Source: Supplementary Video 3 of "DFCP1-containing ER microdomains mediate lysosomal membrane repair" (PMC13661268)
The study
The authors damage lysosome membranes in cultured cells, mostly with the compound LLOMe, film fluorescent markers live, and ask what the lipid PI3P and the endoplasmic reticulum (ER) do in the cell's response.

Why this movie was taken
It is a three-marker recording made to follow a PI3P probe, the ER and lysosomes together in the same cells. U2OS cells stably express GFP-ER-FYVE-WDFY1 (green), an ER-targeted probe for PI3P, and also express the ER marker mCherry–VAPB (magenta). They were loaded with 75 nM LysoTracker Deep Red for 30 min; it labels lysosomes, and loss of its signal is taken as a sign of membrane damage. It appears to be the blue channel here, though the caption does not give its colour. Cells are treated with 250 µM LLOMe; the exact frame of addition is not stated. Single merged panel, one image every 10 s for 30 min; the printed clock runs from 00:00 to 30:00 (read as min:s). Scale bar 5 µm.

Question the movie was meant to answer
Does the distribution of the PI3P probe, the ER marker or LysoTracker change during LLOMe treatment, and if so when and where relative to one another?

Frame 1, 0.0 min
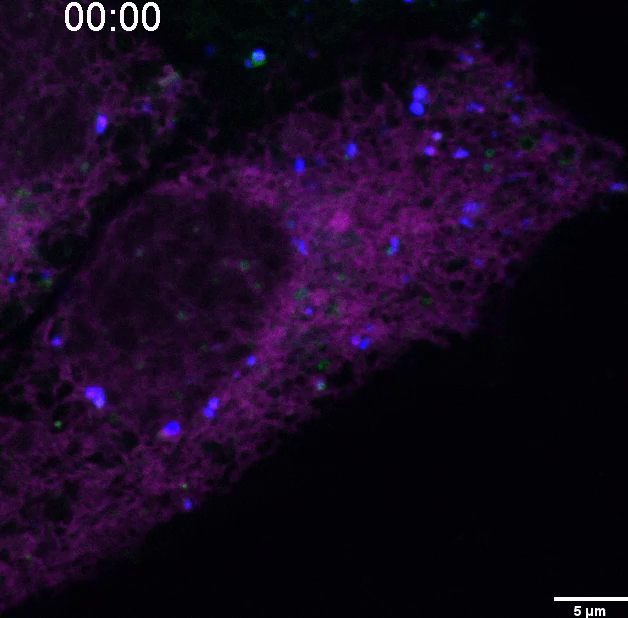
These U2OS cells contain acidic lysosomes threaded through a continuous ER network, and the experiment asks how the two organelles respond when lysosomal membranes are injured. Lysosomes normally stay acidic because the V-ATPase pumps protons behind an intact membrane, and LysoTracker accumulates in that acidity. From other work, cathepsin C inside lysosomes converts LLOMe into membrane-damaging polymers, letting protons escape. PI3P, made mainly by VPS34, normally marks early endosomes. The FYVE probe binds it but is anchored in the ER, so it should concentrate where ER membrane either carries PI3P or reaches a PI3P-bearing organelle. VAPB marks the ER, though it is also a tether that binds partner proteins at contact sites.

For now the lysosomes look largely intact: many compact LysoTracker-filled bodies, single or in small clusters, lie around the nucleus and out to the cell edge. The ER forms a fine mesh, denser beside the nucleus, with no obvious VAPB collars around most lysosomes. The PI3P probe is faint, confined to scattered spots and small rings, probably on endosomes; a few touch lysosomes, but most lysosomes lack it. This looks like a resting baseline, although the frame cannot show whether LLOMe has already been added.

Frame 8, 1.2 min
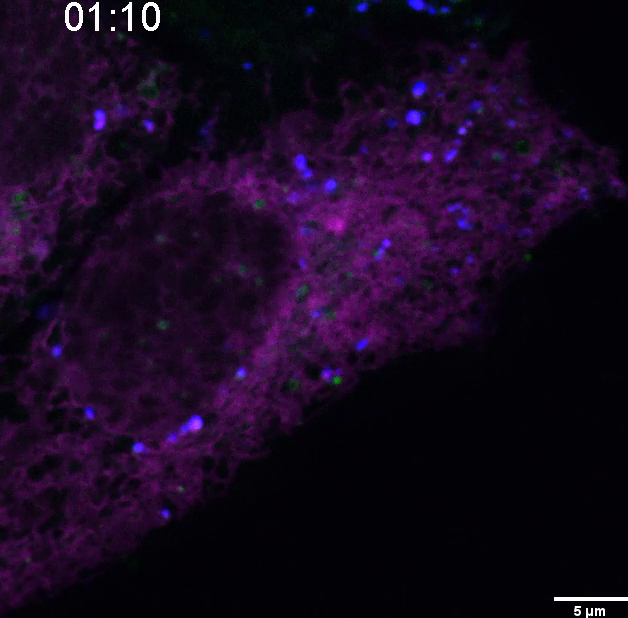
The lysosomes still hold their acid and keep moving, so this interval shows ordinary organelle traffic rather than a damage response. LysoTracker stays bright in most bodies while they shift by up to a few micrometres. Along the nuclear edge, several gather into a short row within about 20 s and remain there, while a nearby cluster thins to a smaller body; a touching pair toward the cell's far end separates. Motors on microtubules probably drive these moves, and a body that fades alone may simply have left the focal plane.

The ER mesh keeps its texture, with no VAPB collars. The leading member of the row does carry mCherry, filling its centre inside a LysoTracker-bright body, so some lysosomes hold VAPB-channel signal at this stage. The PI3P probe remains on sparse spots and small rings, several almost stationary over the nucleus, presumably on endosomes above or below it. In the VAPB-dim neighbouring cell, one mobile LysoTracker body carries the probe from the start, perhaps a late endosome. If LLOMe is already present, it has not yet caused visible leakage or probe recruitment.

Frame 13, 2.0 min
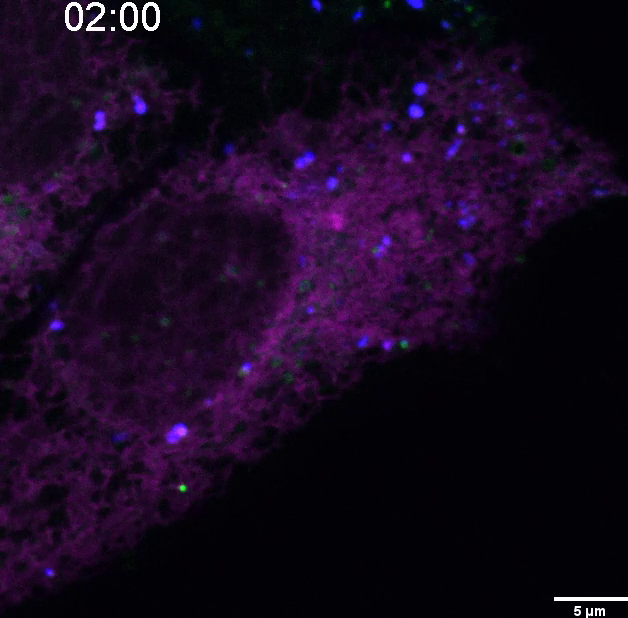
The lysosomes are still acidic and being transported along tracks, so there is no sign of widespread leakage yet. One travels about 8 µm along the cell body away from the nucleus, covering roughly half of that in the first 10 s and then slowing, a speed that fits microtubule motors, probably kinesin. Near the cell margin, a LysoTracker body and a PI3P-probe spot move together past a third lysosome, then draw about 1 µm apart; they were probably neighbouring organelles sharing a track, with no lasting probe recruitment. The row along the nuclear edge compacts as its outermost member leaves and dims.

The row's leading lysosome becomes modestly richer in mCherry relative to LysoTracker. Lumenal mCherry, which survives in lysosomes, and a small focus change are both possible, so a single mCherry-rich body is not by itself evidence of damage.

One nearly stationary probe spot, well away from any LysoTracker body, brightens over about 30–40 s. It could be local PI3P synthesis or an endosome entering focus; a single spot cannot establish a response. The ER mesh remains unchanged, without VAPB collars.

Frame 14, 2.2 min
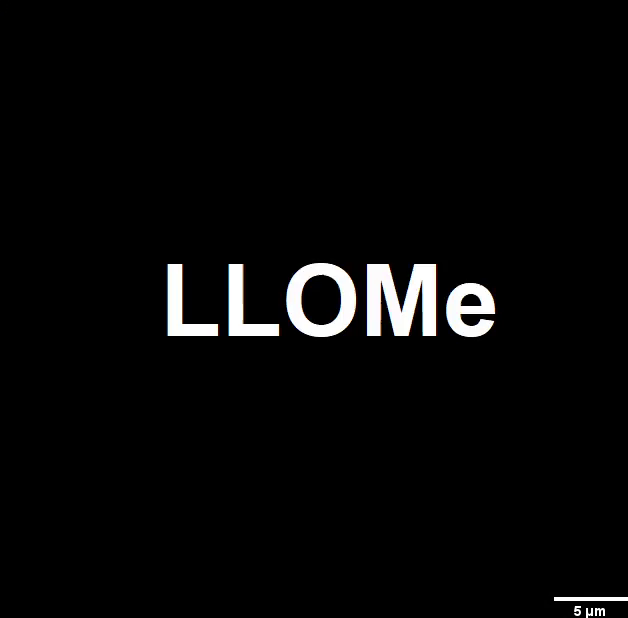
The cells are now being given LLOMe: a card naming the drug replaces the image, so no organelle can be followed here and the missing signals are not a cell response. The card almost certainly marks the addition, which settles what earlier notes left open. The first two minutes show untreated cells, so the long lysosome run, the probe spot moving beside a lysosome and the spot that brightened away from any lysosome all belong to normal traffic and endosomal PI3P turnover, not to damage.

That gives a baseline for judging what follows: most lysosomes acidic and free of the PI3P probe, a few probe contacts, and no VAPB collars. In other LLOMe work, proton leakage usually appears within minutes, once the drug has reached lysosomes and been polymerised. The card carries no clock, so the real pause for addition is unknown and the delay to any response can only be estimated.

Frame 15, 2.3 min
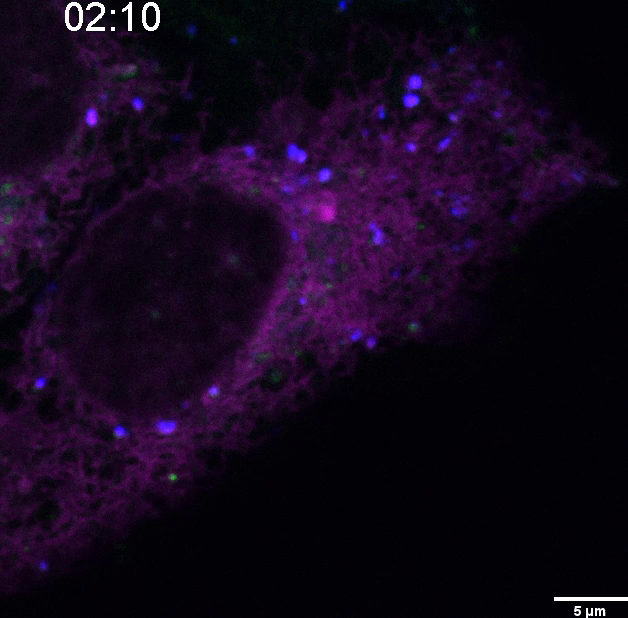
The lysosomes have not yet clearly responded to LLOMe. In this first image after the drug card, many compact bodies around the nucleus and out to the cell edge still hold LysoTracker, so their membranes still contain protons. That is expected if the drug must first diffuse in, reach the lysosome lumen and be polymerised by cathepsin C before it injures the membrane. The clock reads 02:10, but it may simply count frames, so the true exposure could be longer than a few seconds.

The focal plane shifts slightly across the addition: the ER over the nucleus fades by about 30%, and slightly fewer LysoTracker bodies are in view, including the mCherry-containing member of the row at the lower nuclear edge. Small losses at this step are therefore not leakage.

The ER remains a continuous mesh. The compact VAPB-rich patch beside the nucleus, 1–2 µm across, was already there before the drug, so it is probably locally stacked ER or a protein accumulation and not a response. The PI3P probe is still on sparse spots, including those over the nucleus.

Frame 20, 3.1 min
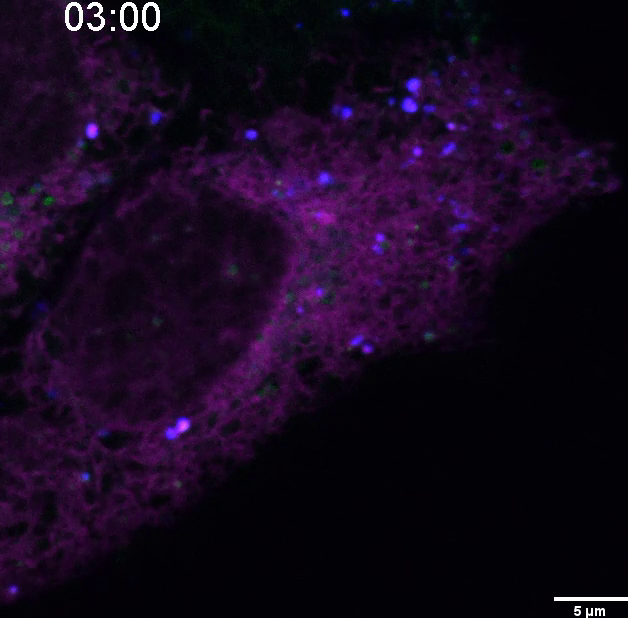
The lysosomes are still mostly acidic and mobile nearly a minute into the LLOMe recording, but the first change on a lysosome may already be under way. The nearly stationary body in the neighbouring cell raises its mCherry signal by about half between 02:10 and 03:00. This is a real gain, because the surrounding ER does not brighten. Most other bodies keep their LysoTracker. A small cluster above the nucleus disappears within 10 s as two bodies appear about 3 µm farther out, probably the same lysosomes carried along microtubules.

Against the lower nuclear edge, a strongly mCherry-filled lysosome is back beside its partner from 02:40. A dimmer mCherry-filled body occupied the same row before the drug, so it has probably returned to focus with more signal. Its mCherry fills the body rather than forming a collar. Lumenal mCherry, which persists inside lysosomes (PMC3931630), or a thin ER coat below resolution could explain it.

The VAPB-rich patch beside the nucleus flattens and dims. The PI3P probe brightens on a few small rings lacking LysoTracker, probably endosomes, too little and too variably to call a response.

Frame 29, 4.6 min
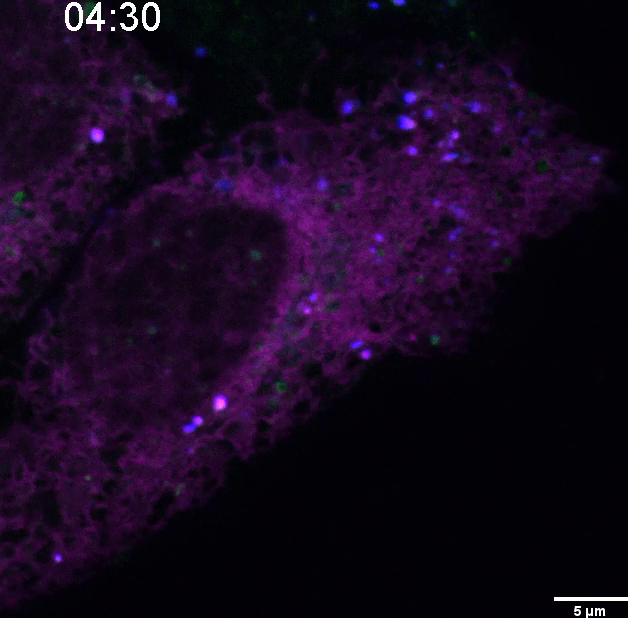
The lysosomes are beginning to respond a little over two clock minutes after the drug card: LysoTracker-rich bodies fall to roughly 40 from nearly 50 just after addition, and the dye dims in many that remain. Most still hold visible LysoTracker, so leakage is early and partial. Some fading also occurred before the drug, so dye bleaching contributes. The neighbouring cell's nearly stationary body shows the change best, with mCherry now about double its resting level while LysoTracker at its edge falls by about half.

The mCherry-rich lysosome at the lower nuclear edge stays beside its partner until 04:10, then moves roughly 3.5 µm along the nucleus within 10 s, probably carried by a microtubule motor, while two smaller LysoTracker bodies remain behind. Its mCherry travels with it, which fits lumenal protein or ER attached to the moving organelle.

The VAPB-rich patch beside the nucleus fades into the surrounding mesh, probably as focus shifts. The PI3P probe still marks scattered spots and rings without LysoTracker; GFP on the neighbour's lysosome is up slightly, too little to call recruitment by itself.

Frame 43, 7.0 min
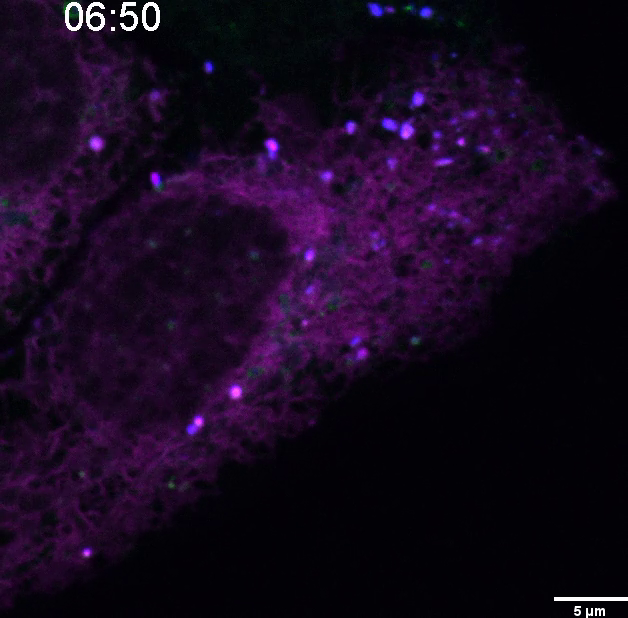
Lysosomes across the cell are now losing LysoTracker and gaining VAPB-channel signal, more than four clock minutes after the drug card. Strongly LysoTracker-labelled bodies are down to about 36–40 from nearly 50 just after addition, and the summed dye signal has dropped by roughly 40%; most bodies still keep some. Total mCherry in bright bodies has about doubled while the ER mesh stays equally bright, so mCherry rises in absolute terms and is not merely unmasked as the dye fades. More ER membrane held against lysosomes could do this, as could lumenal mCherry becoming brighter as conditions inside change.

Traffic continues: one LysoTracker body enters view at the upper cell edge by 05:20 and is joined by others at 06:00, while another settles against the nucleus. The faint body at the upper nuclear edge disappears after about 06:00, so its fate is ambiguous.

The PI3P probe begins a small gain on mCherry-rich lysosomes, including those at the lower nuclear edge and in the neighbouring cell. At 06:50 a probe patch flanks one near the cell border, but that body is moving, so sequential channel capture may separate the signals.

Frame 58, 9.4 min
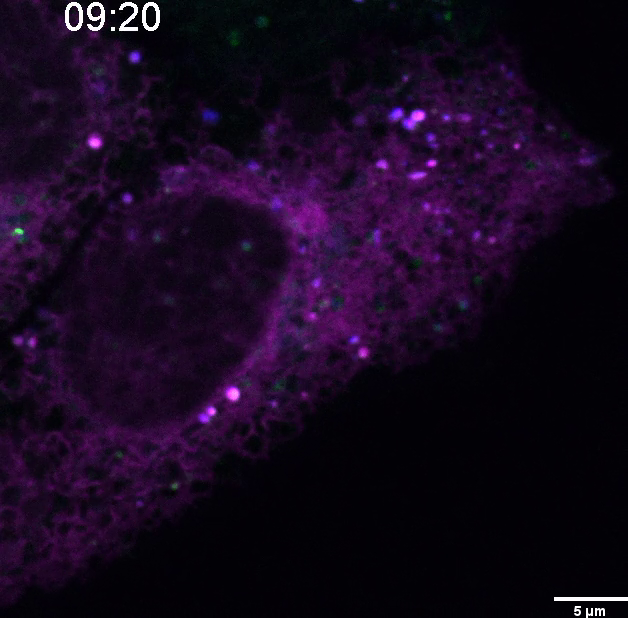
Lysosomes are losing protons across both VAPB-bright cells, about seven clock minutes after the drug card. Strongly LysoTracker-labelled bodies have fallen to about 25, roughly half the number just after addition, though single lysosomes differ in timing. The neighbouring cell's nearly stationary body loses almost all its dye between 06:40 and 09:20 while its mCherry climbs to about three times its resting level. The nearly stationary body in the lower outer cytoplasm also goes dark in LysoTracker and keeps its mCherry. Focus loss would dim both signals, so membrane leakage fits better; the extra mCherry could be ER gathering on the damaged lysosome or a brighter lumenal pool.

The PI3P probe also rises on some of these bodies: GFP on the neighbour's lysosome has more than trebled from its resting level, still well below mCherry. A separate probe spot brightens in that cell away from any clear lysosome, probably on an endosome.

Traffic continues: three bodies gather near the upper cell edge by 08:50, and the small pair at the lower nuclear edge moves to within about 2 µm of the large mCherry-rich lysosome. The ER stays a continuous mesh.

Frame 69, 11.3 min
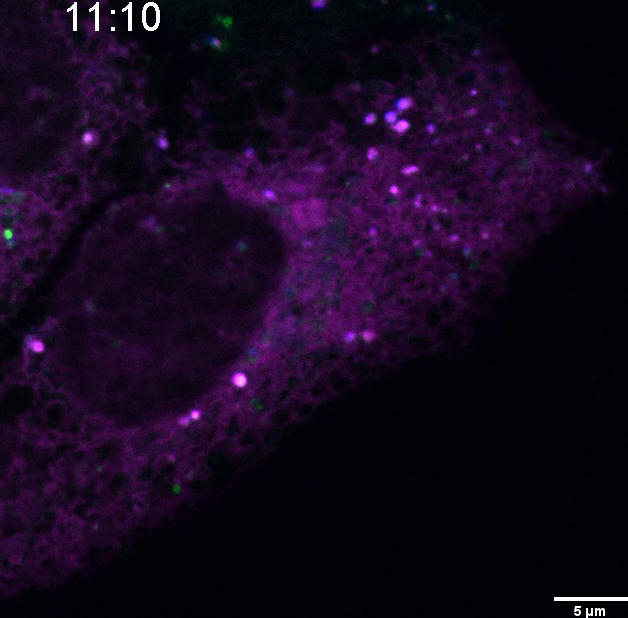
Proton loss is now widespread about nine clock minutes after the drug card: only about 16 strongly LysoTracker-labelled bodies remain in view, roughly a third of the number just after addition. The remaining acidity is uneven. The small pair at the lower nuclear edge and much of the outer cytoplasm's population are mCherry-weighted, whereas some bodies in the upper-edge cluster keep clearer LysoTracker, and one beside the upper nuclear edge is strongly LysoTracker-positive with almost no mCherry. That cluster loosens into four separate bodies, so transport persists.

The almost stationary neighbouring lysosome has essentially no dye left. Its mCherry dips slightly while its GFP holds, so it looks paler; the gained GFP is the PI3P probe or GFP recovering inside the lumen.

In the VAPB-dim cell, a bright mobile body at 10:50 is gone from that place by 11:10, when a LysoTracker body with probe alongside lies about 7 µm away. It could be the same organelle or a baseline-type endosome contact. The VAPB-rich patch beside the nucleus is visible again. The ER mesh persists, its marginal loops blurring with focus.

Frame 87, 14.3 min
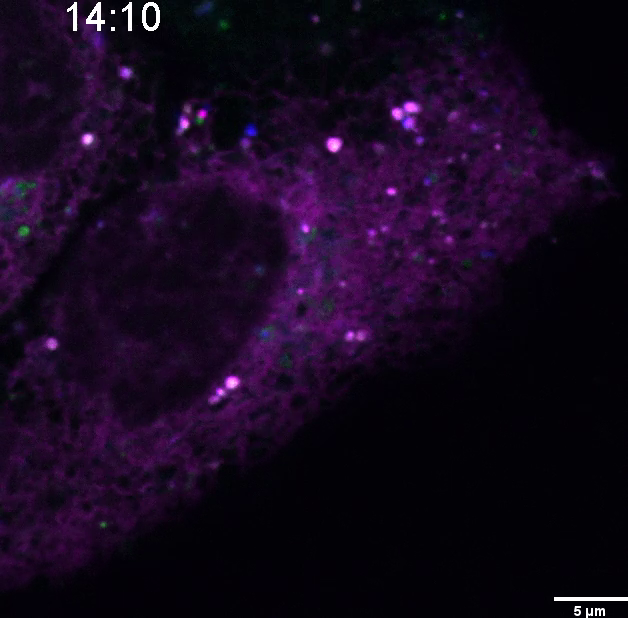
Most lysosomes in view have now lost their LysoTracker, about twelve clock minutes after the drug card: fewer than ten strongly labelled bodies remain, about a fifth of the number just after addition. The last steps can be followed in single organelles. In the close pair of the lower outer cytoplasm, the LysoTracker-rich member loses its dye and comes to match its mCherry-rich partner while hardly moving. In the upper-edge cluster two bodies turn mCherry-rich while another keeps more LysoTracker, and a nearby body remains almost purely LysoTracker-positive, so bleaching alone fits poorly. Total mCherry on bodies is near its highest.

GFP keeps rising on bodies whose dye has gone. On the neighbouring cell's stationary lysosome it increases by about half between 12:00 and 14:10, several minutes after LysoTracker disappeared. A large body appearing near the upper edge by 13:40 is pale as well. Continued PI3P-probe recruitment fits this delay; lumenal GFP recovering slowly as acidity falls remains possible, because the signal fills bodies without resolvable rims.

Transport continues: the small pair joins the large lysosome at the lower nuclear edge by 12:10, separates by 13:10 and rejoins by 13:40.

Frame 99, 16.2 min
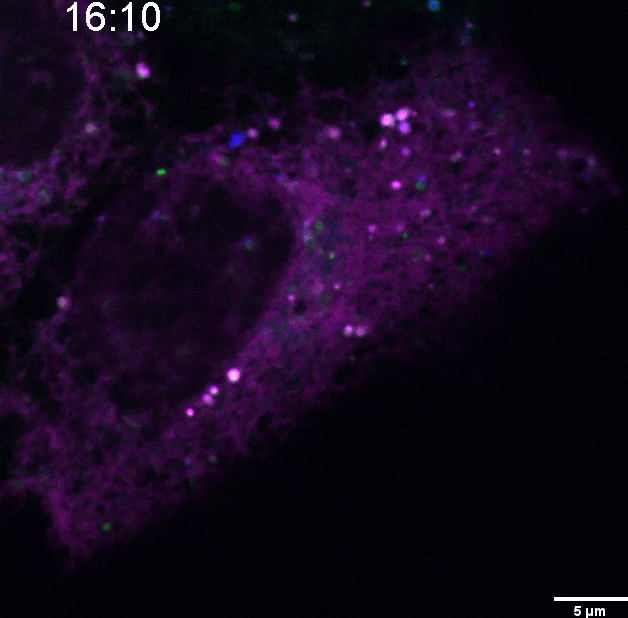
Proton loss is nearly complete in the visible lysosomes about fourteen clock minutes after the drug card, with few exceptions. One body above the nucleus stays strongly LysoTracker-positive, and it carries neither the mCherry nor the GFP gained by the pale bodies it moves among. That contrast argues against uniform bleaching and ties both gains to lysosomes that have lost their acid. The pair in the lower outer cytoplasm has no LysoTracker, keeps its mCherry and gains GFP while barely moving. Traffic continues, and the group at the lower nuclear edge spreads into a string of four. The large pale lysosome near the upper edge stays put until 15:30, then vanishes by 15:50; departure or focus loss is likelier than rupture.

Between 15:50 and 16:10 the cell's lower end pulls into view by at least 4–5 µm, probably a detaching tail retracting under actomyosin tension; the movie does not link it to LLOMe.

The PI3P probe brightens at a spot beside the upper nuclear edge without clear LysoTracker, probably an endosome. Probe fringes on moving bodies may reflect sequential channel capture.

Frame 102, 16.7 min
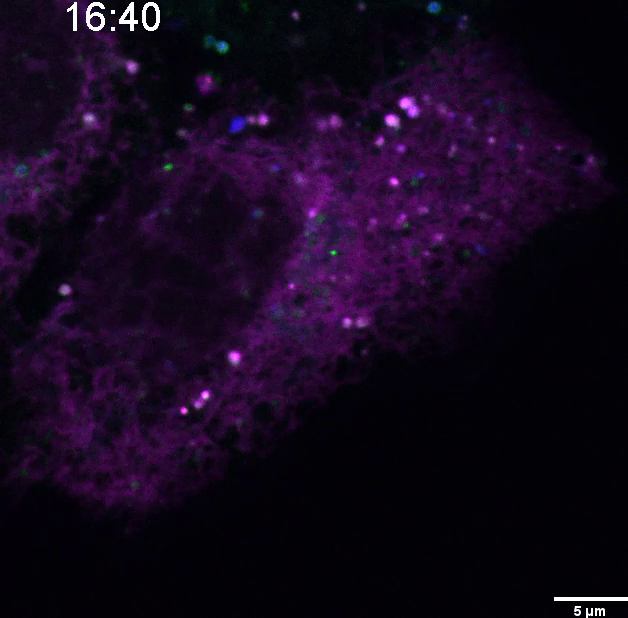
The cell's lower end is still retracting. The tip draws in by roughly another 4–5 µm over 30 s, and a PI3P-probe spot inside it and the marginal ER move inward together. This sustained pull fits continued actomyosin contraction as adhesions release. The ER mesh now shows over the lower part of the nucleus, perhaps because the cell body is changing height. Any link to LLOMe remains unproven.

The lysosomes do not change much in these 30 s. Most have lost LysoTracker and carry mCherry with some GFP, while one body above the nucleus stays strongly LysoTracker-positive beside them without either gain. The pair in the lower outer cytoplasm is unchanged.

In the VAPB-dim cell, LysoTracker bodies carry fairly clear PI3P-probe rims, including two near the border by 16:40. They are still acidic, so they may be late endosomes like the one seen before the drug, or early recruitment. A fringed mCherry-rich body nearby is ambiguous. The spot brightening beside the nucleus lacks LysoTracker and is probably an endosome. Around most dye-free lysosomes, neither ER nor probe resolves into a rim.

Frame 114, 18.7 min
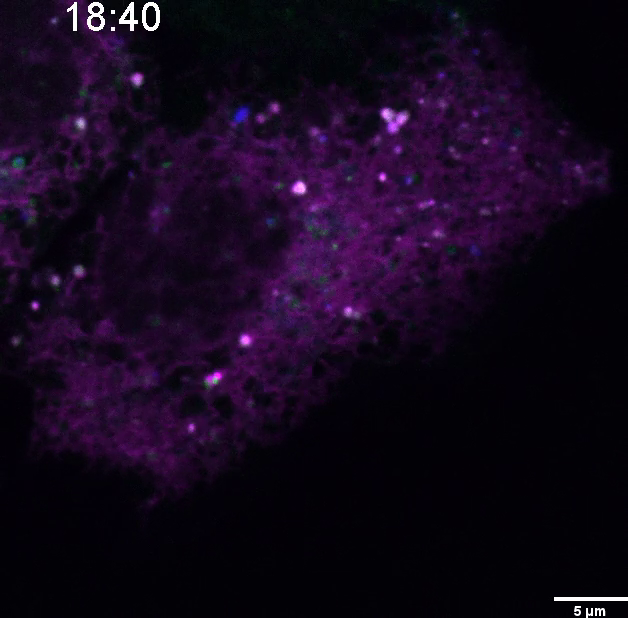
Most lysosomes remain without LysoTracker about sixteen clock minutes after the drug card, and the PI3P-probe signal on them keeps growing. GFP exceeds the local background in more than half of the bodies in view, against about a tenth just after addition. It fills these bodies without resolvable rims, so recruitment and lumenal GFP recovering from acid both remain possible. One body above the nucleus stays strongly LysoTracker-positive and gains neither GFP nor mCherry. The three lysosomes near the upper edge pack more tightly and look pale, and a similar body becomes bright at the upper nuclear edge between 18:00 and 18:40, arriving or coming into focus.

The probe spot beside the nucleus fades, as expected of transient endosomal PI3P, and the rimmed bodies in the VAPB-dim cell move out of view by 17:40, so their fate is unknown. At 18:40 a probe fringe flanks a lysosome in the lower cluster, but it is moving, so sequential capture could cause it.

The tip now retracts more slowly, while the lower-left margin draws in about 9 µm between 16:50 and 17:50, so contraction involves more than one edge. Rounded ER-free spaces become clearer near the lower margin; they could be swollen vesicles or mesh gaps opened as the cell contracts.

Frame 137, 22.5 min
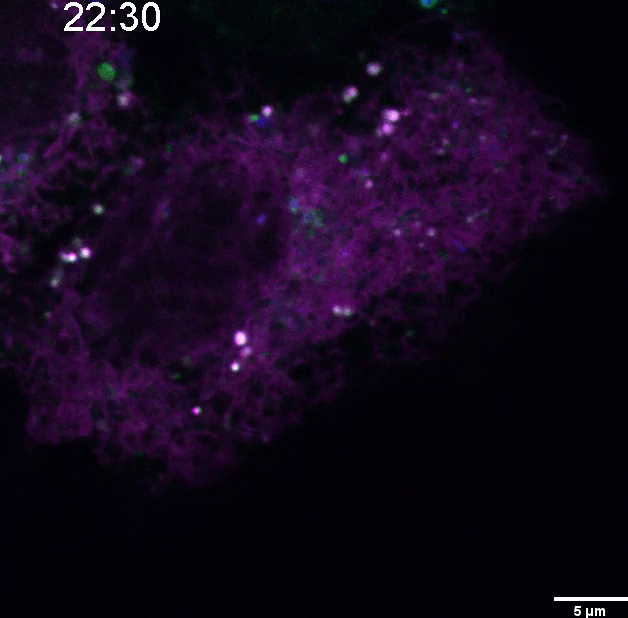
The lysosomes keep shifting from mCherry toward GFP: by about twenty clock minutes after the drug card, GFP marks most of them while summed mCherry has passed its peak and only about five bodies still hold strong LysoTracker. The nearly stationary pair in the lower outer cytoplasm becomes progressively GFP-richer while hardly moving, long after its dye disappeared. GFP rising while mCherry holds or falls means the probe is increasing relative to VAPB; PI3P-probe recruitment would do this, as could lumenal GFP recovering as acidity falls. Clear rims are still missing. The LysoTracker-rich body near the upper edge persists to 21:50 and looks weaker at 22:30 beside a probe spot, too briefly to call rupture or recruitment.

In the neighbouring cell, an irregular probe patch present from about 21:00 rounds up by 22:20 into a probe-rich body about 1 µm across, which could be an endosome, altered lysosome or PI3P-rich ER domain.

Traffic continues as the small pair rejoins the large lysosome at the lower nuclear edge. Tip retraction has nearly stopped. The ER-free spaces change shape, favouring mesh gaps or focus over swollen vesicles.

